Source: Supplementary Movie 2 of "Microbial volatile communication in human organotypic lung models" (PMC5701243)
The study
The authors build a microscale model of the human bronchiole: a central airway lumen lined with primary bronchial epithelial cells and two side lumens lined with lung microvascular endothelial cells, in a collagen/fibrinogen gel containing lung fibroblasts. They use it to study host responses to microbes, including the fungus Aspergillus fumigatus.

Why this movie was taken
It belongs to the immune-cell assay. Wild-type A. fumigatus spores were put in the central lumen and grown for 18 h into hyphae. Polymorphonuclear leukocytes (PMNs, about 90–95% neutrophils) purified from healthy donors' blood and mixed with the nuclear stain Hoechst were then added to the side lumens. One greyscale panel; the paper does not name its channel, but small bright spots would fit Hoechst-stained nuclei. Hoechst is not specific to PMNs. No structures are labelled, and the direction of the central lumen is not marked. Frames are 5 min apart; the printed clock runs 0.0 to 5.0 h (the methods state 3 h of imaging at ×4). No scale bar. The supplement cites Figure 4, but the PMN assay is in Figure 3.

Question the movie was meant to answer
Do PMNs move when hyphae are present, and if so, where and when?

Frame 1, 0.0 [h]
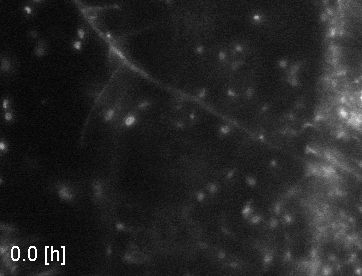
The system is a human bronchiole model in which the fungus *A. fumigatus* faces blood-derived neutrophils across living tissue. Hyphae have had 18 h to grow from spores in the epithelium-lined airway, and the PMNs start in the endothelium-lined side lumens, so to reach the fungus they must cross endothelium and squeeze through a fibroblast-containing collagen/fibrinogen gel. In other settings, neutrophils follow gradients of chemokines such as IL-8, leukotriene B4 and complement fragments, released by stressed host cells or generated at the fungal surface; because a hypha is too large to engulf [PMC2861696], they gather along it and attack with oxidants, granule proteins and sometimes extracellular traps. The movie asks whether such recruitment happens here, and where and when.

At the start, scattered compact spots, probably Hoechst-stained nuclei, lie well apart in the darker gel. Some may be fibroblasts, since Hoechst can label any cell. The bright, crowded zone on one side is the wall of a lumen: the wider companion movie of this same device shows it packed with small bright nuclei, so it is almost certainly the PMN-loaded side lumen, and the airway probably lies across the gel. A long, branching filament spans the gel and reaches almost to this wall. It is about as wide as a nucleus, so it may be a bundle of hyphae, though a gel fibre is possible. Few spots lie along it. One frame cannot show migration, so this is the baseline.

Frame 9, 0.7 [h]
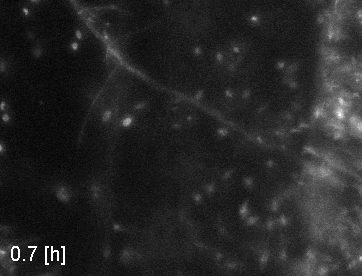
For the first 40 minutes, the cells scattered through the gel stay put: apart from a small shared drift of the field, their spots keep the same spacing. Neutrophils in other gels crawl several micrometres per minute, so these spots are probably fibroblast nuclei or resting cells rather than PMNs streaming inward. The long filament also keeps its course, with no clear extension or gathering of spots along it; that neither proves nor excludes a hypha, since its growing tips could lie elsewhere.

The activity is at the crowded margin. Bright bodies there rearrange from frame to frame, too quickly to follow individually, which fits motile PMNs among fixed cells. A thin, jagged structure at its edge fades, returns as a short hook, then reaches into the gel again by 0.7 h. It may be a cell probing or squeezing through the matrix, or several cells in file. Because a similar structure was present at the start, this is local motility, not yet evidence of invasion or directed recruitment.

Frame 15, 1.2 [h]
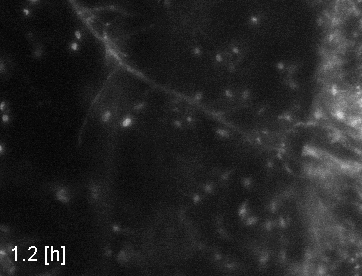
A few motile cells now seem to be working in the gel just outside the crowded margin, the first hint of exit from the PMN lumen. From about 0.9 h, small bodies appear along the last stretch of the long filament, where it meets the lumen wall, and by 1.2 h several form a loose, irregular group there. They change shape and place between frames, so single paths and net direction cannot be traced, but their small size and restlessness fit PMNs squeezing through matrix.

On the opposite side of the gel, a faint, straight thread comes into view at about 0.9 h and lengthens toward the PMN lumen. Advance from a tip is what a hypha does and a fixed gel fibre does not, so fungus is probably invading from the airway side.

The jagged structure keeps re-forming at the same spot, and an elongated band just inside the margin brightens around 1.1 h, then partly dims. Cells may be using one weak point or fibre-aligned path, as neutrophils often do in collagen, or the filament may be a local source of attractant; the frames cannot separate these. The cells farther into the gel still hold position, supporting fibroblasts or resting cells, so any recruitment is local and small.

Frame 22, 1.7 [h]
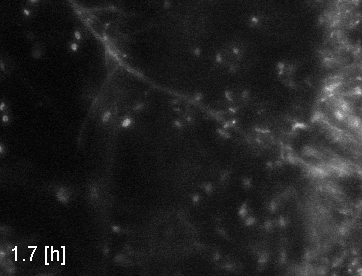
PMNs now seem to be leaving the crowded margin and advancing into the gel, a stronger sign of exit than the loose group seen earlier. Small, shape-changing bodies brighten just outside the margin at 1.3–1.5 h. From 1.6 h others appear farther in, and by 1.7 h several lie together on the filament about a dozen nuclear widths from the lumen wall. Five-minute gaps prevent certain tracking, but this order suggests net outward movement along the filament's line.

The jagged structure thickens at 1.6 h, then leaves a compact bright body separated from the margin, consistent with a cell or small group pulling free. Below it, a second strand reaches into the gel, so there may be more than one exit.

The filament itself does not visibly lengthen, and may guide the cells physically or, if fungal, attract them. The thread on the airway side keeps extending, its tip approaching the end of the filament's side branch, which supports live hyphae in this gel. One small body leaves the filament's path: seen just outside the margin at 1.3 h, it reaches a stationary cell by 1.7 h, so not every motile cell follows the filament. The deeper nuclei remain still, and recruitment is still sparse.

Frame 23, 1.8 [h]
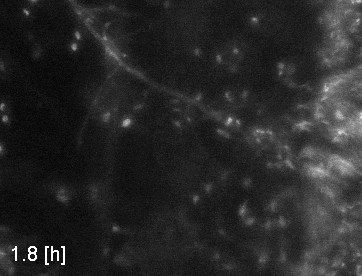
PMNs seem to keep working in the gel between the crowded margin and the cluster on the filament, but these five minutes bring rearrangement rather than a clear advance. The second strand loses its visible link to the margin and now appears as separate small bodies, which suits a loose file of cells better than one continuous process. Closer to the filament, a streak becomes a beaded row, and the cluster regroups into two bright spots. The beads could be several cells or the lobes of deforming neutrophil nuclei; the resolution cannot tell which.

The compact body I described as pulling free has spread and dimmed without moving farther in, so its release is less certain. The margin itself reorganises just as quickly, a darker gap opening within it, probably as cells shift or the mass is pulled.

The filament and deeper nuclei remain unchanged over this one step, so PMN activity is still confined to the strip near the margin, and a fungal attractant remains unproven.

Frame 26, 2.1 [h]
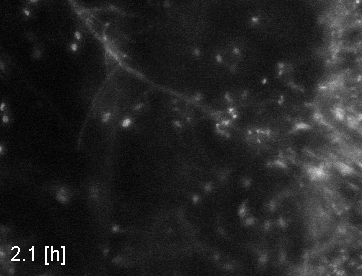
At least one motile cell now makes a clear exit, the most traceable migration so far. A small body appears just outside the margin at 1.9 h, then lies farther into the gel at 2.0 and 2.1 h. If one cell links these positions, it covers roughly two to three widths of a still nucleus per 5 min, plausible for a crawling neutrophil. Its signal is only about half as wide as the still nuclei nearby, which fits the small nuclear lobes of a PMN and not a fibroblast. A second body appears behind it by 2.0 h but barely advances. The leader passes to one side of the filament, so it is not simply following that structure.

Meanwhile, bright bodies on the filament rearrange into a larger, beaded cluster by 2.1 h. Probably PMNs are pausing or gathering there; neutrophils elsewhere amplify such clusters by releasing leukotriene B4 [PMC7372224], but the cue is unseen here. The beaded row nearer the margin holds its place, so it looks more like arrested cells than a moving file. The second strand rejoins the margin, then separates again, without net progress.

On the airway side, the growing thread closes on the tip of the filament's side branch.

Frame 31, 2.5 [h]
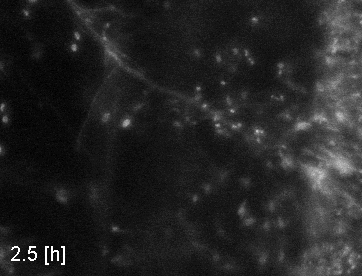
PMNs now seem to reach deeper into the gel, in stop-and-go steps. The probable leader stalls near its 2.1 h position until about 2.3 h, changing from compact to two-lobed and back. By 2.4 h that spot is empty, and a two-lobed body lies farther in, reaching a group of still nuclei at 2.5 h. If this is one cell, it paused and then moved quickly; its shape changes fit a segmented neutrophil nucleus being squeezed through matrix, though two cells could look similar.

Other motile bodies now pass the cluster on the filament. One brightens on the filament at 2.3 h, and by 2.5 h one lies on it and another just beside it, while the cluster loosens. This suggests that cells move on from the cluster rather than only accumulating. The beaded row tightens and reopens in place, probably cells or nuclear lobes shifting locally.

Some cells leave the filament's line, yet emigration is focused. Small spots have roughly tripled, to about 20, in the sector where the filament meets the lumen wall, while the gel farther along the wall on one side of it gains none and on the other only one or two. The airway-side thread has grown past the branch tip and continues toward the PMN lumen, so hyphae are probably advancing as PMNs emerge. A shared weak point could also explain the focus.

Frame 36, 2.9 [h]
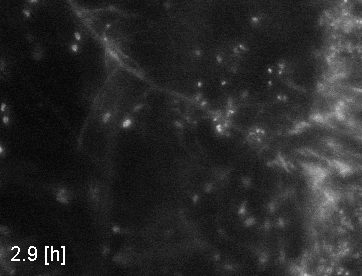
PMNs now seem to gather more than advance, while a few others appear along the route beside the filament. The cluster on the filament tightens by 2.7 h and stays compact, and the two bodies just ahead of it barely move. This weakens my view that cells were moving on through it; probably PMNs are being held there, by adhesion, dense matrix or a local cue.

The beaded row holds its place but opens into a small ring of spots around a dimmer centre by 2.9 h, perhaps PMNs surrounding another cell. The probable leader shifts within the group of still nuclei without going deeper. From 2.7 h, small bodies appear nearer the margin, likely later migrants off the filament's line.

At the margin, bright bodies stretch into streaks pointing into the gel, and one beyond the edge becomes star-shaped without advancing. That suits a spread cell or pulled matrix better than a PMN file, so some earlier "exits" here are doubtful.

The airway-side thread keeps lengthening, at roughly ten nuclear widths per hour since about 1.2 h, and a second one appears parallel to it. Steady tip growth in a shared direction makes hyphae the likely identity. The filament's trunk also begins to widen and fray, perhaps by branching.

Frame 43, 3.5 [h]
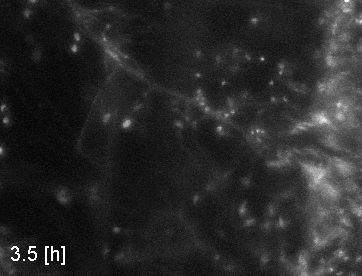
PMNs now seem to redistribute along the filament rather than go deeper. The compact cluster loosens from about 3.0 h. A bright knot forms on the filament farther in at 3.3 h, and by 3.5 h spots form a chain along this stretch, with one compact body left at the old cluster site. Held cells are evidently not locked in place, but the front of the chain hardly advances, so adhesion or fibre guidance is as plausible as a chemical cue.

Nearer the margin, one small body moves away from the edge by 3.1 h, then lingers, briefly elongating at 3.3 h as a squeezed nucleus would. The probable leader breaks up or dims among the still nuclei, and a spot shifts slightly back toward the margin. The ring and star-shaped structure stay in place, favouring anchored cells or matrix.

The filament keeps its course, but fungal growth around it continues. The first thread has crossed the side branch and run on well beyond it, and several fine threads now lie parallel to it, all directed from the airway side toward the PMN lumen. PMNs have gathered on the older, thicker filament and not visibly at these young tips, perhaps because the tips are still out of their reach.

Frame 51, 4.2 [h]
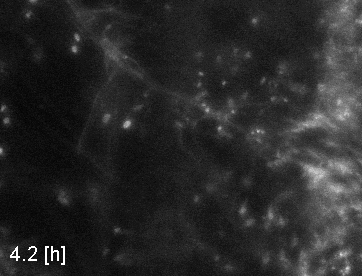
Another PMN probably leaves the crowded margin, well away from the filament. A compact body separates from the edge at about 3.8 h, lies farther into the gel at 3.9 h, and by 4.1 h brightens within a group of stationary spots. By 4.2 h it has probably shifted sideways to a neighbouring spot. Going quickly and then slowing among anchored cells fits crawling through matrix followed by contact or confinement. This exit shows that a PMN can leave without the filament as a track, but it is a lone event beside the many spots gathered where the filament meets the wall.

Away from the chain, the small body that had lingered near the margin turns back: from 3.7 to 3.9 h it retreats toward the edge and joins another spot. So PMNs here do not all move steadily toward the airway.

Along the filament, cells redistribute again. The farther-in knot brightens at 3.7 h and then thins, leaving fewer bright spots on the chain and one just to its side, perhaps a cell that stepped off. No front advances deeper. The ring and deep nuclei hold position. Fine threads on the airway side become clearer and more numerous, and the filament's trunk broadens further, so the fungus keeps growing while PMN penetration has stalled.

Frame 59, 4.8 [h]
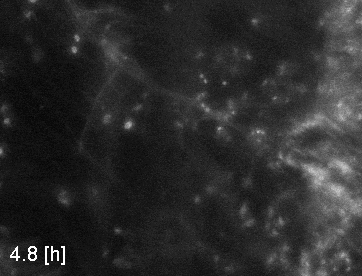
PMNs in the gel now mostly shift locally, and no front moves deeper. The clearest step is beside the filament: at 4.2 h a small body lies between the chain and another spot just off it, and by about 4.5 h it has moved away from the chain and closed up with that spot. The pair then stays together to 4.8 h. It could be two cells in contact or the lobes of one neutrophil nucleus, but the move is sideways, so the filament is not holding every cell. Most of the chain, the ring and the deeper nuclei keep their places.

Near the margin, a group of bodies repeatedly merges, splits and curves into an arc without leaving its site, as confined motile cells or one deforming cell might. The two strands above it change more slowly. The lower one becomes continuous with the margin, and the upper one bends around a darker gap, probably through spread cells or matrix under tension. That supports reading them as anchored structures rather than files of PMNs.

Parallel threads now cross the gel on the airway side, and the filament's trunk is about twice as wide as at the start, probably from added hyphal branches. The PMNs have therefore not stopped the fungus here. Without a fungus-free comparison, the cue that drew them remains unproven.

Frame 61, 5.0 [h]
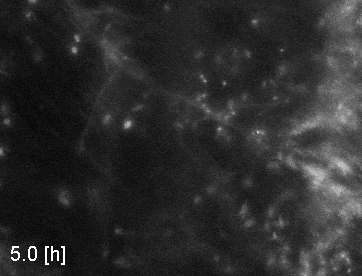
The PMN response ends in local movement, with no new advance. In the confined group near the margin, the lowest body draws away from its neighbours by 5.0 h, over only about one body width, so a cell or nuclear lobe is probably shifting within its pocket. The chain on the filament, the pair beside it, the ring and the deep nuclei hold their places. The anchored strands change only slightly in outline. A tiny new spot appears in the gel off the filament's line at 5.0 h; it could be another migrant or a nucleus coming into focus, and a single frame cannot decide.

Over the five hours, small spots, probably PMN nuclei or their lobes, rose from about 6 to 20 where the filament meets the lumen wall, mainly between 0.9 and 2.3 h, and then levelled off; lone exits occurred elsewhere, as near 3.8 h. The cells moved in bursts, then stalled on the filament or among stationary cells. Meanwhile, threads that are probably hyphae kept growing from the airway side toward the PMNs. The focus at the filament favours a local fungal cue, but guidance along it or damage to the wall would produce the same pattern, and no fungus-free control is shown.

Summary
In this bronchiole model, PMNs loaded beside endothelium must cross a fibroblast-containing gel to reach hyphae. Here, small, shape-changing bodies, about half as wide as the still nuclei and so probably PMN lobes, emerge from a crowded margin. The wider companion movie of the same device shows this margin to be the wall of a nucleus-packed lumen, almost certainly the PMN lumen.

Little leaves in the first 40 minutes. From 0.9 h small bodies appear where a thick, branching filament, probably a hyphal bundle, meets this wall, and by 1.7 h several lie farther along it. One probable migrant advances at 1.9–2.1 h, pauses, then goes deeper by 2.5 h. Small spots in this sector rise from about 6 to 20 by 2.3–2.7 h, then level off. Later cells mainly stall or shift locally; one leaves elsewhere near 3.8 h and another turns back. A chain on the filament and a ring of spots persist to 5.0 h.

The fungus keeps growing. From about 0.9 h a thin thread lengthens from the airway side toward the PMN lumen, by roughly ten nuclear widths per hour; more follow, and the filament's trunk about doubles in width.

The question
Yes, cells that are probably PMNs move, and the movie shows when and where: mostly between about 0.9 and 2.3 h, in the sector where the filament meets the lumen wall. In the companion view, spots there about double, while no other stretch of the wall gains more than about three, and the far side of the PMN lumen, away from the fungus, gains hardly any. Whether hyphae attract them is not settled. The coincidence favours it, but one device, one filament and no fungus-free control cannot exclude guidance along the filament or a breach in the wall.

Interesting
First, PMNs gather on the old, thick filament and not visibly at the young growing threads. The filament reaches their lumen and the threads do not, so contact or a short-range signal may matter more than the mere presence of fungus. Confidence is moderate for the pattern, low for the cause. A fungal reporter, gels without fungus, and an inert fibre touching the wall would test this.

Second, threads lengthen and the trunk frays while PMNs sit nearby. In another device, neutrophil contact made *A. fumigatus* form new branches [PMC5261818], but here growth also occurs far from any PMN, so simple continued growth is enough. Confidence is high for lengthening, moderate that the threads are hyphae. A fungal viability reporter, with and without PMNs, would test this.

Third, one small body beside the filament, present by 2.5 h, is at nearly the same place at 3.5 and 5.0 h, and the margin's streaks and dark gaps form only around the filament's contact. PMNs may be arrested by adhesion, tight matrix or death, and the wall may be pulled or pierced there; imaging through a deformed wall could also make streaks. Confidence is low. A death dye, an endothelial junction marker and beads in the gel would separate these.

